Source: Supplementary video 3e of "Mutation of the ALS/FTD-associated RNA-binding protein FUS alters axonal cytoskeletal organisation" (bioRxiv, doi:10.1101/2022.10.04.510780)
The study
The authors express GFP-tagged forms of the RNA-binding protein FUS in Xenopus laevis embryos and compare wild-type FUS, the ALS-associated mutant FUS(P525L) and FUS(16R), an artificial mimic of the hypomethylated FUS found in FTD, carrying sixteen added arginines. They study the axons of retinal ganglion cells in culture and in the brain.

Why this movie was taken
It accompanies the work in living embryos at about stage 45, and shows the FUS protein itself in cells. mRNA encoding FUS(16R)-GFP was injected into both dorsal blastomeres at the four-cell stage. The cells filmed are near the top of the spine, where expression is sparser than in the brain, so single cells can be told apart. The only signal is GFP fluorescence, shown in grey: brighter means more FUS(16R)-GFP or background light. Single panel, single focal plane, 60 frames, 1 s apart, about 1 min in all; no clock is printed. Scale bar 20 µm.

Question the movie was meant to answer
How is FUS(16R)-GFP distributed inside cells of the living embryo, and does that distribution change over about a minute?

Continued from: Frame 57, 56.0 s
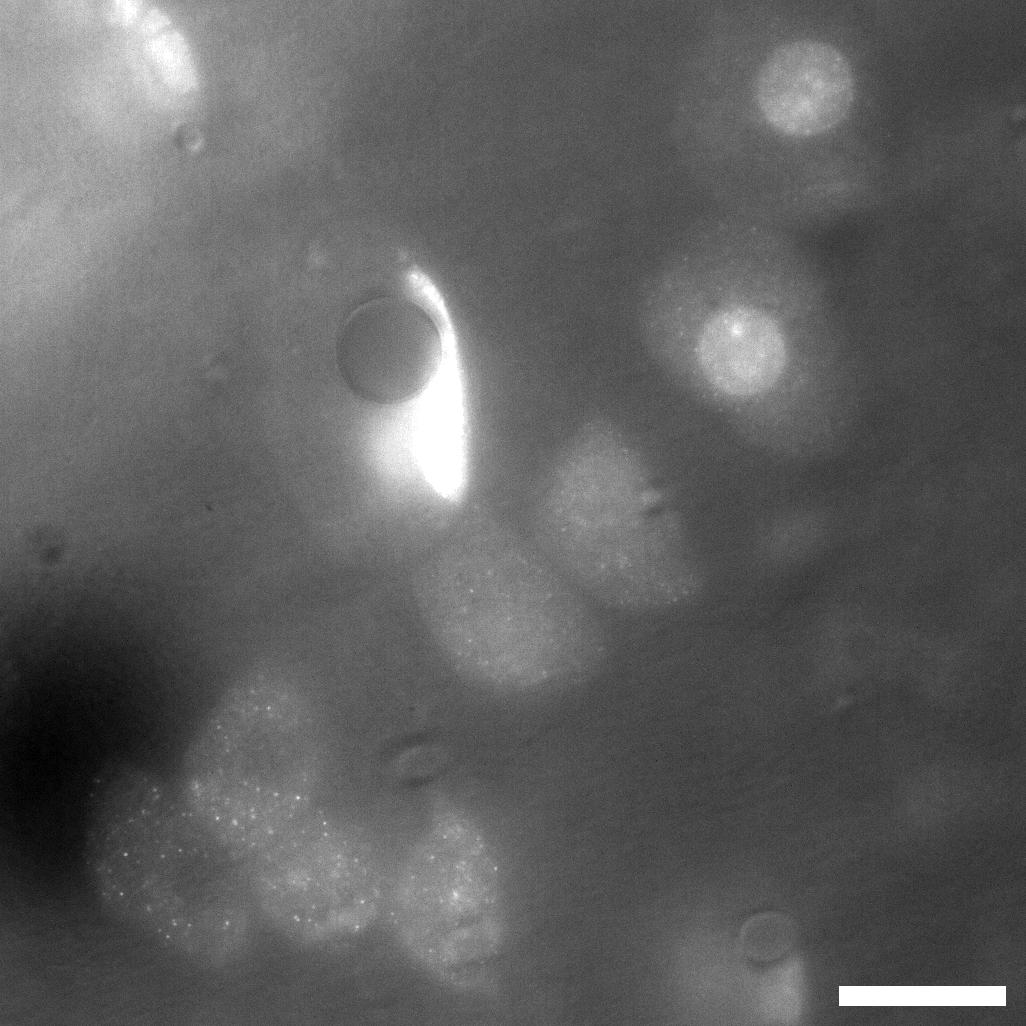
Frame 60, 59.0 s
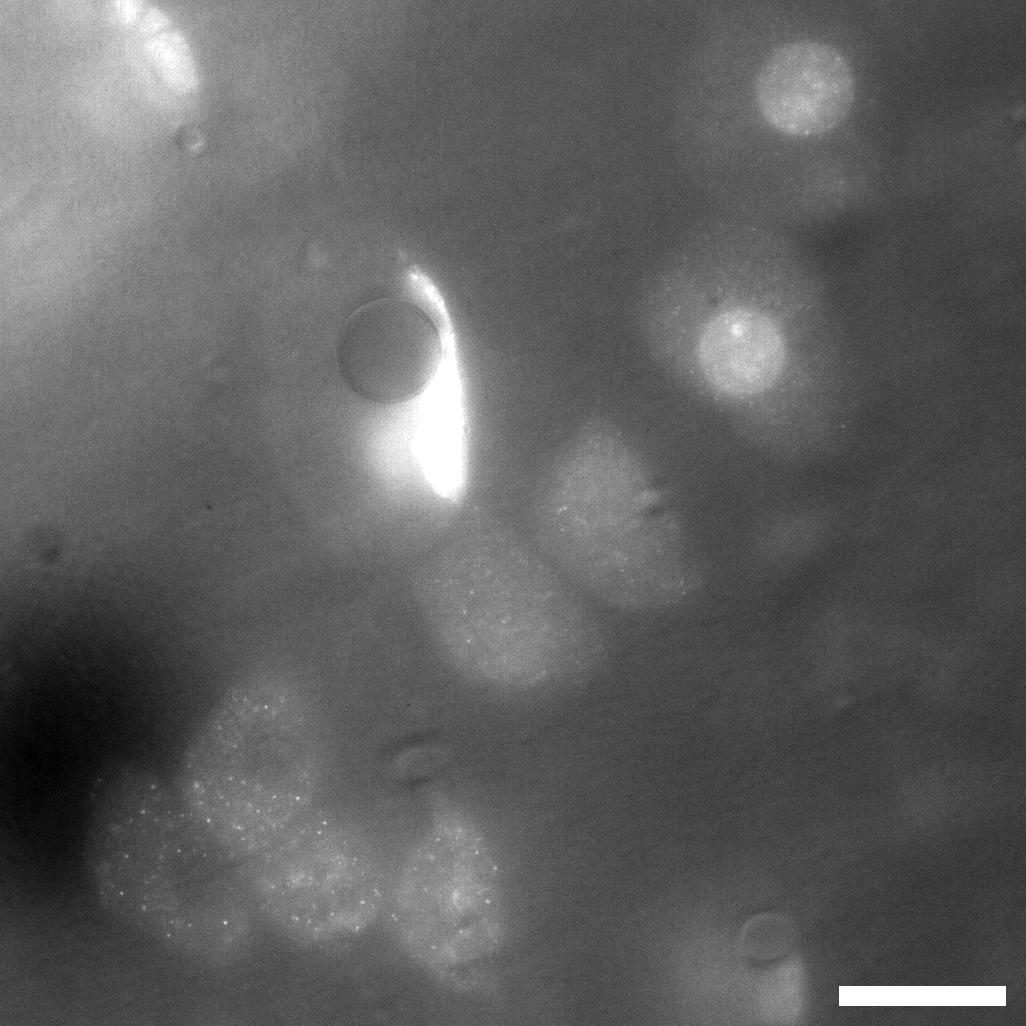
FUS(16R)-GFP ends the minute with no net change in how the cells divide it, while individual assemblies continue to jostle locally. In the upper clustered cell, the bright punctum at the edge facing the rightmost cell stays within about 0.3 µm over these three seconds and gains no brightness, as does the one where the upper and middle cells meet. Many of the upper cell's other puncta, near its lower edge, change brightness or position within a second, so the mixture of held and mobile granules persists. The broad assembly at its opposite edge stays in focus, and its puncta-poor centre is still there. The brightest punctum of the rightmost cell dims further at its site, to about half its starting brightness.

Each of the more diffuse cells still has at least one faint punctum at a site it has kept throughout, so held assemblies are not special to the clustered cells.

The labelled nuclei, including the bright patch in the lower one, keep their contrast with the cytoplasm; cells and background have all dimmed together by some 7-10% over the minute, as photobleaching would cause. Small cytoplasmic FUS(16R) assemblies therefore exist in some of these living cells and can last tens of seconds, but their internal fluidity remains untested. Without wild-type FUS for comparison, this movie cannot attribute them to the added arginines.

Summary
FUS normally moves between nucleus and cytoplasm, and contacts between its tyrosines and arginines let it condense; in FUS(16R), the added arginines should favour this (in purified protein they do, PMC5927716). At 0 s, two cells concentrate FUS(16R)-GFP in round nuclei, one with a bright internal patch, and the lower one also shows dim, faintly speckled cytoplasm. Four clustered cells lack bright nuclei and hold diffuse protein with many submicrometre cytoplasmic puncta, while two cells between are mostly diffuse with few, weak puncta. This partition shows no clear net change through 59 s: the bright nuclei stay about 1.6 times as bright as their cytoplasm while everything dims by 7-10%, probably through bleaching. Within the clustered cells, some puncta stay near their sites for the whole minute, probably tethered, while others shift or pass through focus; a few faint puncta in the diffuse cells are held as long. Puncta move most in the upper clustered cell, typically about 0.3 µm per second against 0.1-0.2 µm in its neighbours. Two granules there jitter 1.2-1.95 µm apart until one fades within a second at 55 s; its partner gains no brightness, so loss of focus is likelier than merger. The rightmost cell's brightest punctum holds its site but dims to about half by 59 s; it dimmed and recovered earlier, so axial movement is likelier than dissolution.

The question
Partly answered. FUS(16R)-GFP is distributed differently between cells: concentrated in two nuclei in some, and diffuse with discrete cytoplasmic puncta or few weak specks in others (clear at 0 s). Comparing 0, 16, 32, 48 and 59 s shows that this overall distribution is stable for a minute, while small assemblies change position, brightness or focus. The movie does not establish formation, dissolution, fusion or fission, because one plane cannot separate these from movement in depth. It also cannot show whether puncta are liquid or solid, how fast molecules exchange, or whether the added arginines cause them, since no wild-type FUS is shown here.

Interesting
First, bright nuclei and prominent cytoplasmic puncta occur in different cells. Nuclear import, dose or cell type may set how much FUS is available to condense in cytoplasm. The pattern is clear here, but the cells are few and the focal plane may contribute. Volumetric imaging with a nuclear marker, cell-type markers and a co-injected dose reporter would test it.

Second, some puncta remain within a few tenths of a micrometre while others move, and the share that moves differs between neighbouring cells. Tethering to cytoskeleton, membranes or an RNA meshwork is probable; the anchor is unknown. Fast volumetric tracking before and after actin or microtubule depolymerisation, with RNA-granule and membrane markers, would test this.

Third, the lower bright nucleus keeps a bright patch in place from 0 to 59 s. It could be a nuclear body or transcription site enriched in FUS; its persistence is clear, its identity a guess. Co-labelling nucleoli, histone locus bodies and active polymerase, plus photobleaching recovery, would identify it and measure exchange.

